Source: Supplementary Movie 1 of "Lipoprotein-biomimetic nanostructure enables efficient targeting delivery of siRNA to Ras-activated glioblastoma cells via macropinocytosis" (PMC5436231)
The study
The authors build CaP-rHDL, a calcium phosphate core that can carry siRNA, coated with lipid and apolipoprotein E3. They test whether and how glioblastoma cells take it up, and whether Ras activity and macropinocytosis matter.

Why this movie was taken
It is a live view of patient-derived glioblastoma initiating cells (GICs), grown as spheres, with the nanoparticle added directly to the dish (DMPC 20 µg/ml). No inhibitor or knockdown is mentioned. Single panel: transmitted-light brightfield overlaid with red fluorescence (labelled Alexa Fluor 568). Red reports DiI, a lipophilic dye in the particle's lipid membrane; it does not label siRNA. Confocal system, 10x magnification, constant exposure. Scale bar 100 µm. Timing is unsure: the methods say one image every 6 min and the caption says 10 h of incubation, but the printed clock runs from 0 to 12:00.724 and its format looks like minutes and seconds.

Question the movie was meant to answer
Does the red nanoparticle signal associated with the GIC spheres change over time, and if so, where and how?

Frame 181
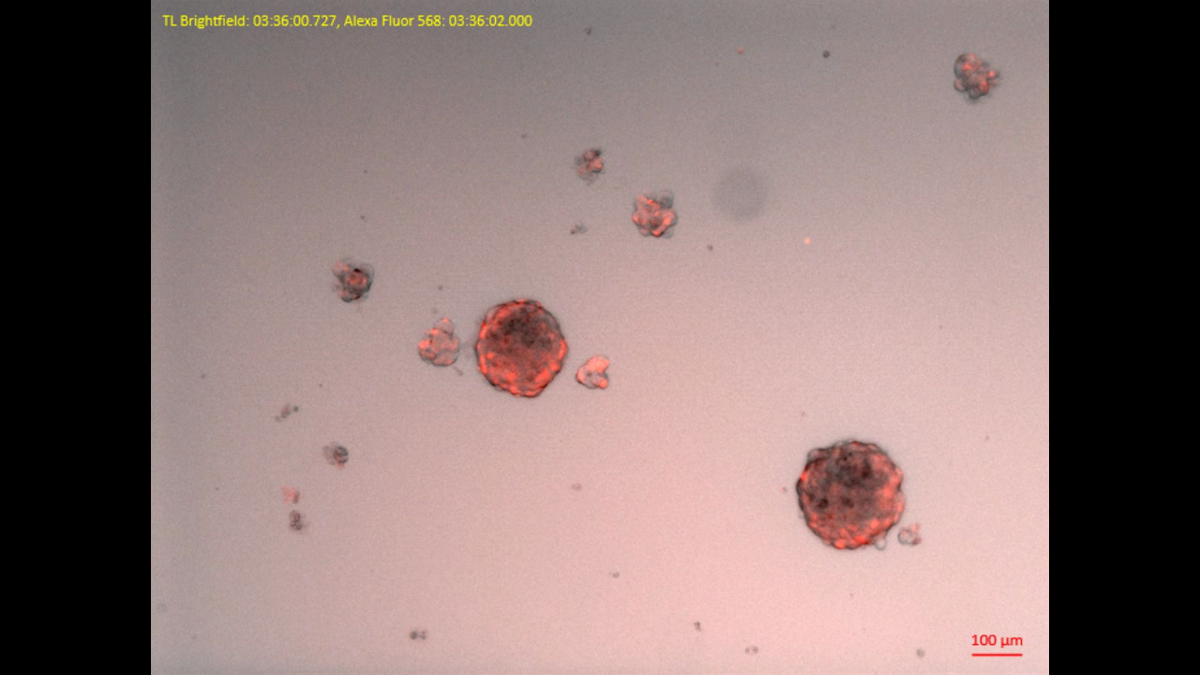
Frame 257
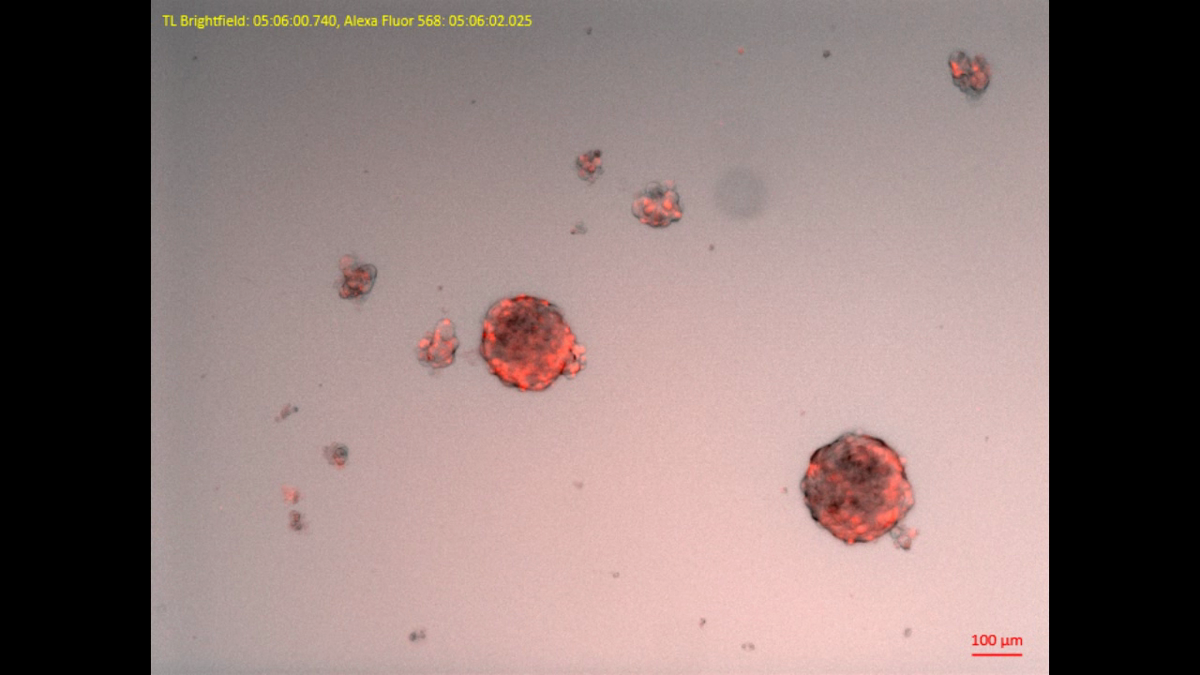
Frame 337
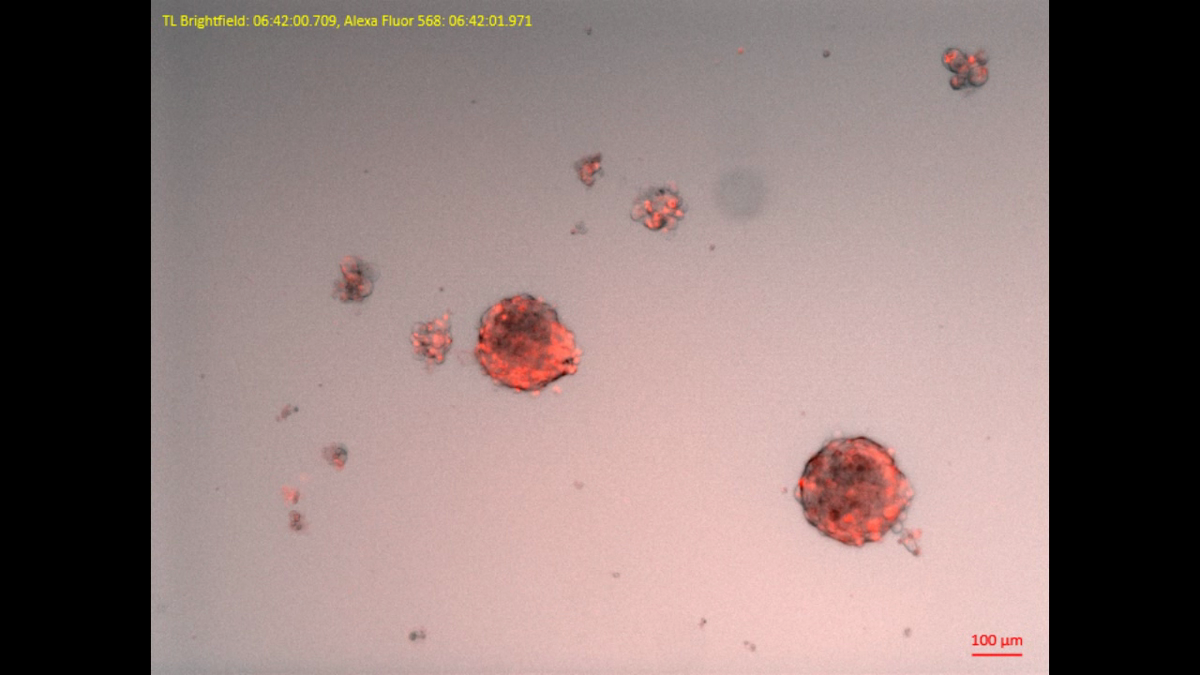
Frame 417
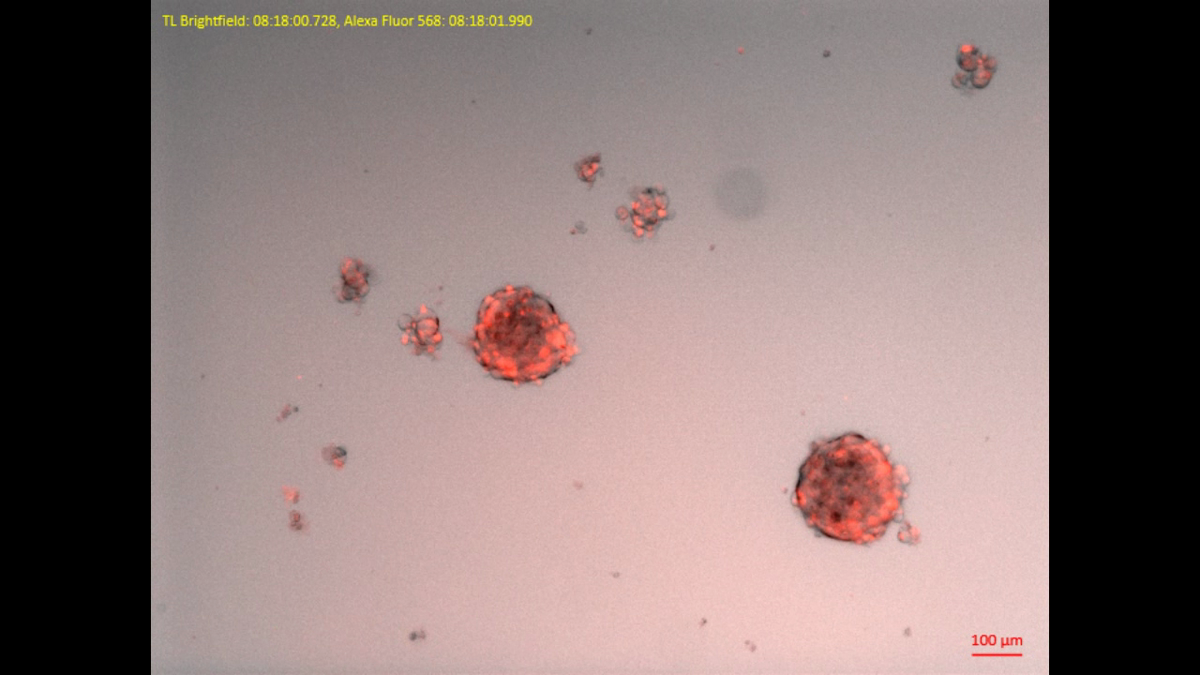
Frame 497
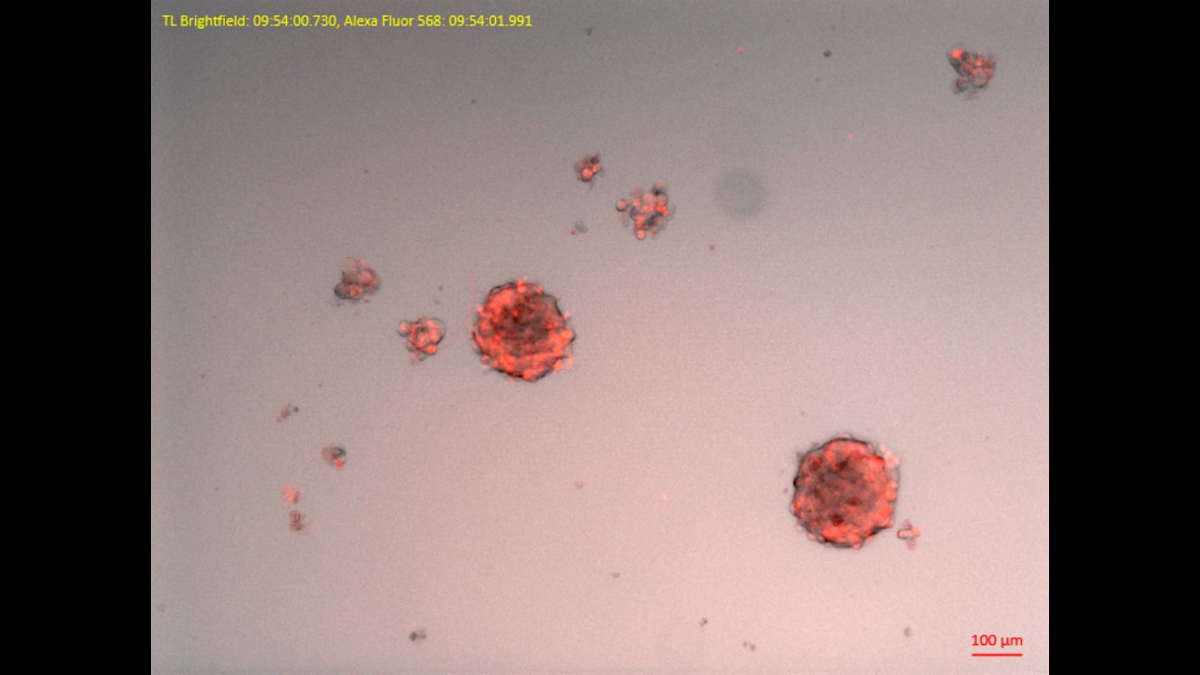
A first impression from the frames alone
Large clear, DiI-poor round bodies bulge from otherwise labelled clusters and some later disappear. Seen: thin-walled, translucent round outlines, roughly cell-sized, protrude beside bright DiI patches. On the lobed cluster one lasts a couple of hours and is no longer distinct as the cluster tightens around 9 h 54 min. Established: large blebs exclude organelles, and sustained Ras and macropinocytic signalling in glioblastoma cells can cause massive vacuolation and death (methuosis). Inference: these may be giant blebs, swollen cells or huge fluid vacuoles. The study concerns Ras and macropinocytosis, so vacuolation would be directly relevant. A macropinosome full of particles should carry some DiI, so low signal favours a bleb, a dilute vacuole or a cell that did not take up particles.

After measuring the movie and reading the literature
Pale round bulges on tumour spheres, cause unknown
Pale, roughly cell-sized round bulges with little nanoparticle dye do stick out of some tumour-cell clusters. One was clearly there before it gained a patch of dye, so some are probably ordinary rounded cells rather than giant fluid vacuoles, but the movie has no untreated control or cell marker to prove it.

What cannot be tested comes first. The movie has no nuclear, membrane or death marker and no untreated companion, and my attempt to track the main body automatically failed. The cause of these bodies is therefore open.

Patient-derived glioblastoma spheres slowly redden as they collect DiI-labelled particles. The first reader saw pale round bodies bulging from two clusters and suggested giant blebs, swollen cells or vacuoles. The bodies are real. Among 121 images over 12 h, I examined six bodies in one movie, and three were measurably DiI-poor for part of their life.

On the lobed cluster, one round body about 25-30 um across stands out for about two hours. Its outer half is at background red at frames 351-361 and slightly above it at most later points, with 28 units at frame 427. A labelled disc in the same cluster reads 59-100. By frames 461-491 a similar outline there carries a bright patch, but the link is by eye.

The best evidence for an ordinary cell comes from that cluster's upper lobe. It was present from the start, nearly unlabelled at frame 51 (centre 4, peak 10), and then gained a focal cap (centre 8, peak 64 at frame 111). This is one of six bodies. A bleb rising from a labelled cell could look similar.

On the left cluster, a clear lobe stays near background red until frame 281, then blurs into a halo still visible near frame 381, so its disappearance is at least partly focus. It was not seen to gain a cap. The later body reported there is dark rather than clear.

The source paper shows comparable bodies without discussing them. Its Fig. 8f has clear round bodies on the rims of spheres after control-siRNA particles and ATF5-CaP-LNC, while the untreated sphere is smoother. That is one image per condition, with different sphere sizes, but it counts against calling the bodies wholly ordinary and keeps particle-related swelling possible. Four of five clusters measured also became more irregular, but the fifth did not, and dye affects the outline.

Methuosis is unlikely: in glioblastoma it appears as many fusing internal vacuoles, though coarse pixels prevent exclusion. The nearest paper found enlarged rounded cells behind apparent blebs on KRAS-mutant endothelial spheroids. What remains new is a short time course of a few such bodies. An untreated movie and a nuclear label would settle it.

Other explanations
1. Persistent bleb or swollen, stressed cell, possibly particle- or imaging-related: about 30%. For: thin smooth outline, featureless interior, body 1 red-free at first; Fig. 8f has clear round bodies on the rim after NC-CaP-rHDL and, larger, ATF5-CaP-LNC (48 h), while the DMEM sphere is smoother. Clusters in this movie also become knobblier. Against: one image per condition, spheres of different size; 2 of 6 bodies are present within 80 min; low apoptosis after NC-CaP-rHDL (Fig. 8f, Supp. Fig. 9); ordinary dynamic blebs cycle in minutes (established knowledge).
2. Methuosis-type vacuole: about 4%. Described methuosis is many fusing phase-lucent vacuoles within cells (PMC3118192); the source gives macropinosomes as 0.2-5 um. No fusion seen, but the pixels are too coarse for a strong negative.
3. Cell that never took up particles: about 5%; possible for body 3, does not fit body 2.
4. Pure artefact: about 1%; outlines recur over many images. Defocus does contribute to the loss of body 3.

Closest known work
PMC12784968 (opened, passages): nearest. KRAS-G12V endothelial spheroids form large surface 'blebs' after 10-14 days; dissociation pointed to rounded, enlarged single cells. Same: large round bulges on spheroids that can be cells. Differs: endothelial, engineered KRAS, days, no nanoparticle; control spheroids stayed smooth.
PMC3118192 (opened, passages): methuosis in U251 glioblastoma. Same: glioblastoma, macropinocytosis. Differs: adherent, drug-induced, many internal vacuoles.
PMC6733836 (search opening only): silver-induced irreversible blebs in U251. PMC4329815, PMC7851083 (search openings only): methuosis reviews.
Left as new: only a time course of a few such bodies with DiI in one GIC movie.

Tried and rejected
First whole-field segmentation gave no output, replaced by cropped segmentation. Ring tracking failed, so continuity of body 1 is by eye. Solidity rejected as proof of particle effect: DiI enters the mask and the lobed cluster goes the other way. Grey-channel census of seven objects was used for viewing, not counting. ROIs were placed by hand; repeated frames mean 121 independent images, and chroma is in 2 px blocks. Movie 2 cannot test the finding.

